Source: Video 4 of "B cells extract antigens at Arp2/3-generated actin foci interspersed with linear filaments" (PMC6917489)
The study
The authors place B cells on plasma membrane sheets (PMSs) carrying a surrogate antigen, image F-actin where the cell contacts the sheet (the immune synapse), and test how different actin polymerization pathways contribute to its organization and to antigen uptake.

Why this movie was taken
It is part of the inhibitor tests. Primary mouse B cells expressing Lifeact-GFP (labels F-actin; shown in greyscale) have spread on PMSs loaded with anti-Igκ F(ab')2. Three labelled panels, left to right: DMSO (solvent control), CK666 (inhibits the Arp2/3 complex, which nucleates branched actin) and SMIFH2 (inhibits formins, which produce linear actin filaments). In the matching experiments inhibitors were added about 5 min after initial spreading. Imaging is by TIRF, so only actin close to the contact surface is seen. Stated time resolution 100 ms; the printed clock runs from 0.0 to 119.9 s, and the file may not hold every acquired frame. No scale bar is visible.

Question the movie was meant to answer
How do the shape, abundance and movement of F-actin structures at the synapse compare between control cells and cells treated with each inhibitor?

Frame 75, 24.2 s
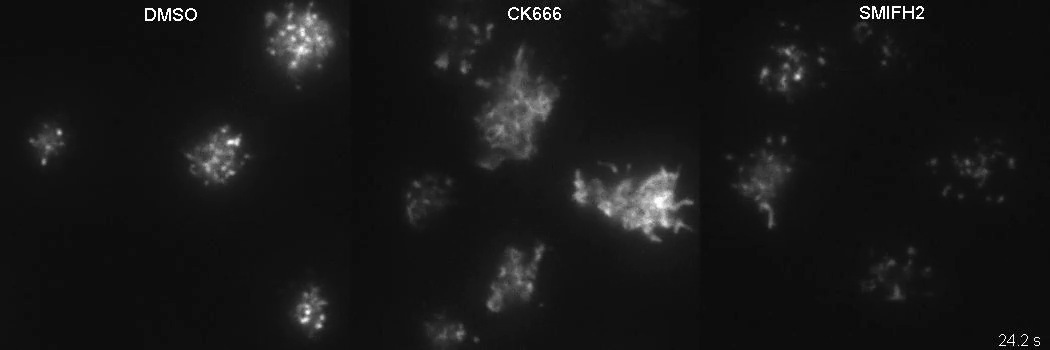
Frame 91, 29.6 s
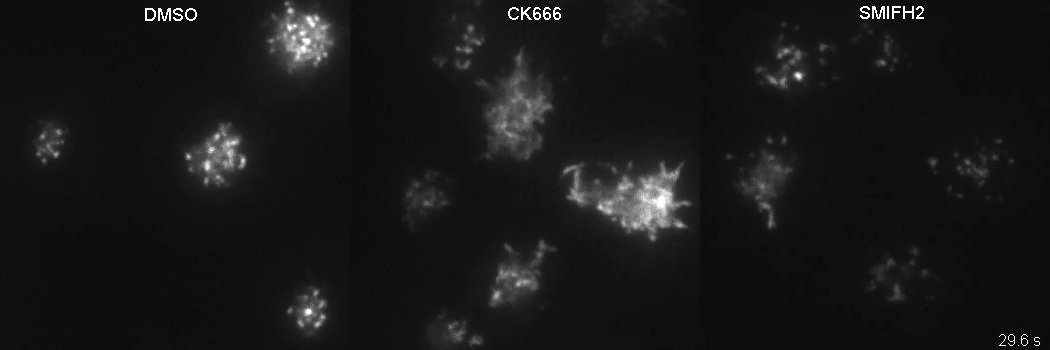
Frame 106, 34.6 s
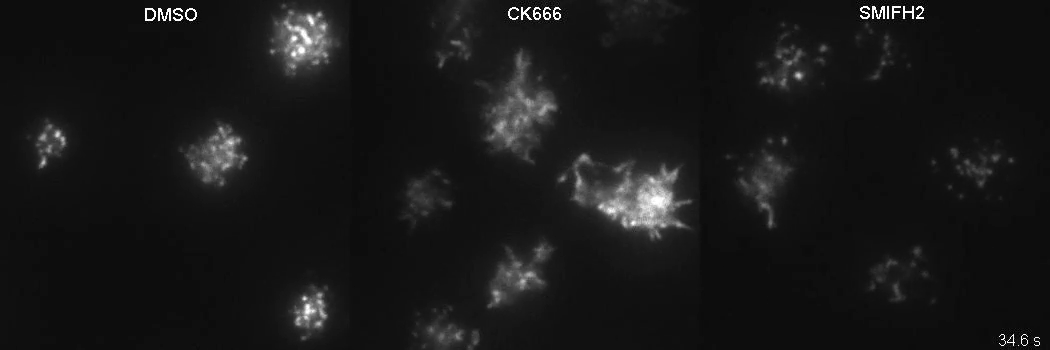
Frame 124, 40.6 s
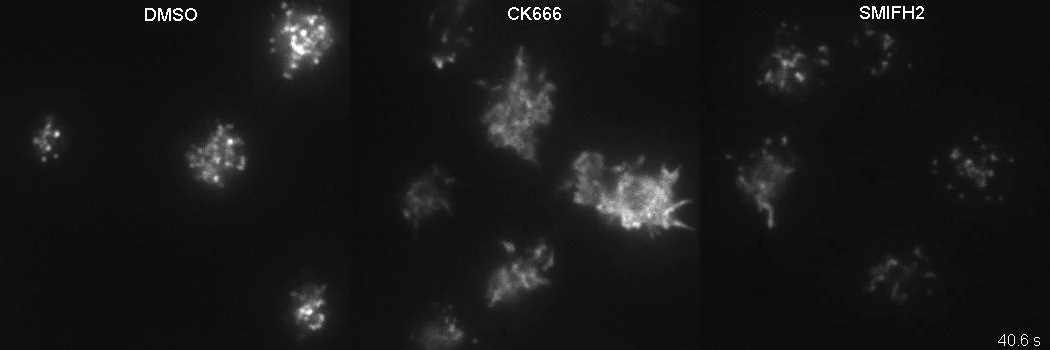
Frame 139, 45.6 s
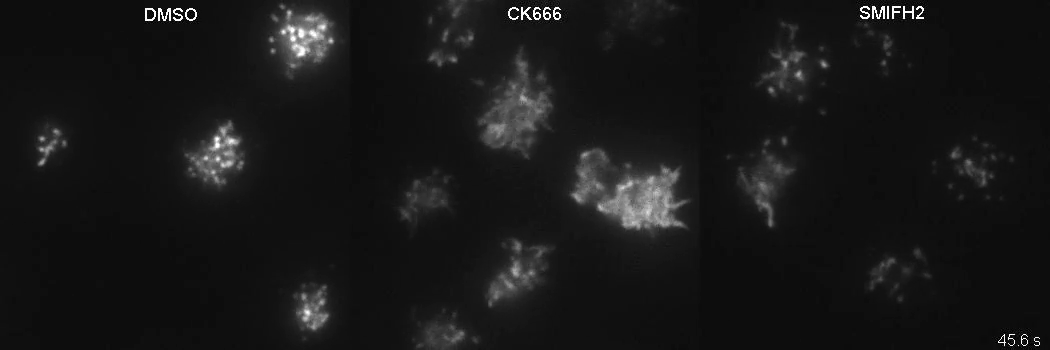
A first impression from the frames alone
Linear bundles seem to frame a region that then fills with mesh, giving broad edges with Arp2/3 blocked. Seen in frames: in one cell a bar becomes a hook, then a frame, and the enclosed area is filled as a rimmed lobe by about 41 s. In another, a lower spike thickens and widens into a mesh-filled wedge by about 110 s. Established knowledge: broad protrusions usually depend on branched actin, while formins favour spikes. Inference: bundles may act as scaffolds between which membrane and a secondary network spread, an alternative route to a broad edge. Residual Arp2/3, blebs acquiring cortex, or folds settling onto the sheet could also explain it.

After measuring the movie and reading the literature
Actin outlines that sometimes fill in
In one drug-treated B cell, bright actin bars outlined a patch at the cell edge that lit up within about two seconds, but 10 of 23 edge bulges counted in four treated cells had no bar beforehand and one untreated cell showed a weaker version, so the bars are not shown to build the edge.

What could not be tested comes first: no movie here combines CK666 with a membrane or height signal at this resolution, with complete Arp2/3 loss, or with myosin inhibition. The cause of the filling is therefore inferred.

What is seen: in one CK666 cell of four analysed, a bar becomes a hook and then an arch (frames 75-115), while the enclosed patch stays at 47-49 grey levels until frame 119. It then reaches 94 by frame 126, about 2 s, almost together across the patch. The lobe is gone by frames 180-210. In a second cell a lower spike at frames 288-305 thickens into a finger and joins a wedge by 325-338; this was judged by eye and has no enclosing frame. Drift, frozen frames and saturation do not explain either.

The claim that bundles frame and give broad edges when Arp2/3 is blocked is not supported. Of 23 broad-edge events in four CK666 cells, 10 had no thin structure beforehand (10 of 17 and 13 of 29 at other thresholds). In the second cell a dim smooth lobe swelled first and gained its bright rim afterwards, and another dim lobe followed. A DMSO cell in Video 8 formed a ring from bars, whose hole brightened from 52 to 67-77 as the ring partly broke down: a weaker, partial counterpart, in the one DMSO cell viewed closely.

Some measurements go the other way. In event 1 the rim truly comes first. Eight of 23 events have prior thin structure more than random margin points do, five of them in the bright cell. Total signal in event 1 rises only about 20%, which fits actin rearranging. Rounded lobes also occur in a para-nitroblebbistatin cell, which weakens a simple myosin-driven bleb. Association at an active margin still does not show guidance.

I favour loosely attached margin bulging, settling and retracting in the TIRF layer, at about 50%. Residual Arp2/3 (foci are reduced, not abolished), actin redistribution and a bundle scaffold remain open.

Of the source paper I opened Fig. 2, Fig. 2 supplement 1 and text passages. It reports dynamic, curving fibers after CK666 but not this sequence; the other figures were not opened. The nearest opened paper, PMC7028084, shows actin-poor balloon-like protrusions in Arp3-depleted T cells; PMC4072770 shows blebs and pseudopods in Arp2/3-inhibited epithelial cells. What remains new is one rim-first lobe.

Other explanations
(a) Residual Arp2/3 making small lamellae between bundles, about 20%. For: CK666 reduces but does not abolish foci (Fig. 2B); thin lamellipodia occur in untreated synapses; partial ring-and-fill in 1 DMSO cell. Against: nothing measured; no stronger inhibition available.
(b) Bundle scaffold guiding a broad edge without Arp2/3, about 10%. For: events 1 and 2; association above chance in 8 of 23 events, 5 of them among the 7 in the bright cell. Against: no prior thin structure in 6 of 9 events in the large cell and 4 of 4 in the lower cell; DMSO and para-nitroblebbistatin cells also have prior thin structure, so it is not CK666-specific; association at an active margin is not guidance; threshold-dependent.
(c) Bundle actin dispersing into mesh inside an existing lobe, about 15%. For: the arch falls (84 to 61) before the interior rises. Against: box total rises about 20%, so redistribution alone does not account for it.
(d) Drift, splicing, bleaching or display artefact, under 5%.

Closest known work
Nearest opened: PMC7028084 (passages). Arp3 knock-down primary T cells with Lifeact-GFP form transient balloon-like protrusions initially devoid of actin. Same: lymphocyte, reporter, reduced Arp2/3. Differs: knock-down, migration, blebs judged by lack of Lifeact; no bundle-first lobes.
PMC4072770 (opened, passages): Arp2/3-inhibited MCF10A keep protruding, with blebs and weakly adherent pseudopods that do not need myosin II or high formin activity. Same: broad protrusions with Arp2/3 inhibited. Differs: epithelial cells, CK-869, no bundle-first order.
Abstracts only: PMC7882613 (Arp3-depleted fibroblasts spread using filopodia and raise FMNL2/3), PMC6805013 (bleb-based movement of confined neutrophils without Arp2/3 or WAVE), PMC6591008 (Arp2/3 in B cell synapses).
Searches 37 and 38 for bundle-directed lamellipodia gave no direct match. Left as new: one rim-first lobe in a CK666-treated primary B cell on a membrane sheet.

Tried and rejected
Halo-matched test for pre-existing material: a few grey levels, inconclusive. Edge detector: first run kept border events and was replaced (there, too, several events had prior thin structure); second returned nothing, cause unknown; third excluded border events. Middle threshold, events with prior thin structure: CK large 3/9, bright 7/7, lower 0/4, left 3/3. Video 8 DMSO 8/9 at threshold 55 (4 at p<=0.05) and 4/5 at 40 (0); para-nitroblebbistatin 7/8 at 55 (5) and 1/3 at 40 (2); main-movie DMSO cell 3/3 at 45 (1), no events at 30. Counts are small, events in a cell are not independent, and movies differ in frame interval, so rates were not compared. The detector scores any thin structure, not specifically a bundle or a frame. Not run: detector on Video 5, Video 10 or the SMIFH2 panel; close view of the main-movie DMSO cells. Figure 6 video 3 Lifeact is too noisy for edge scoring.

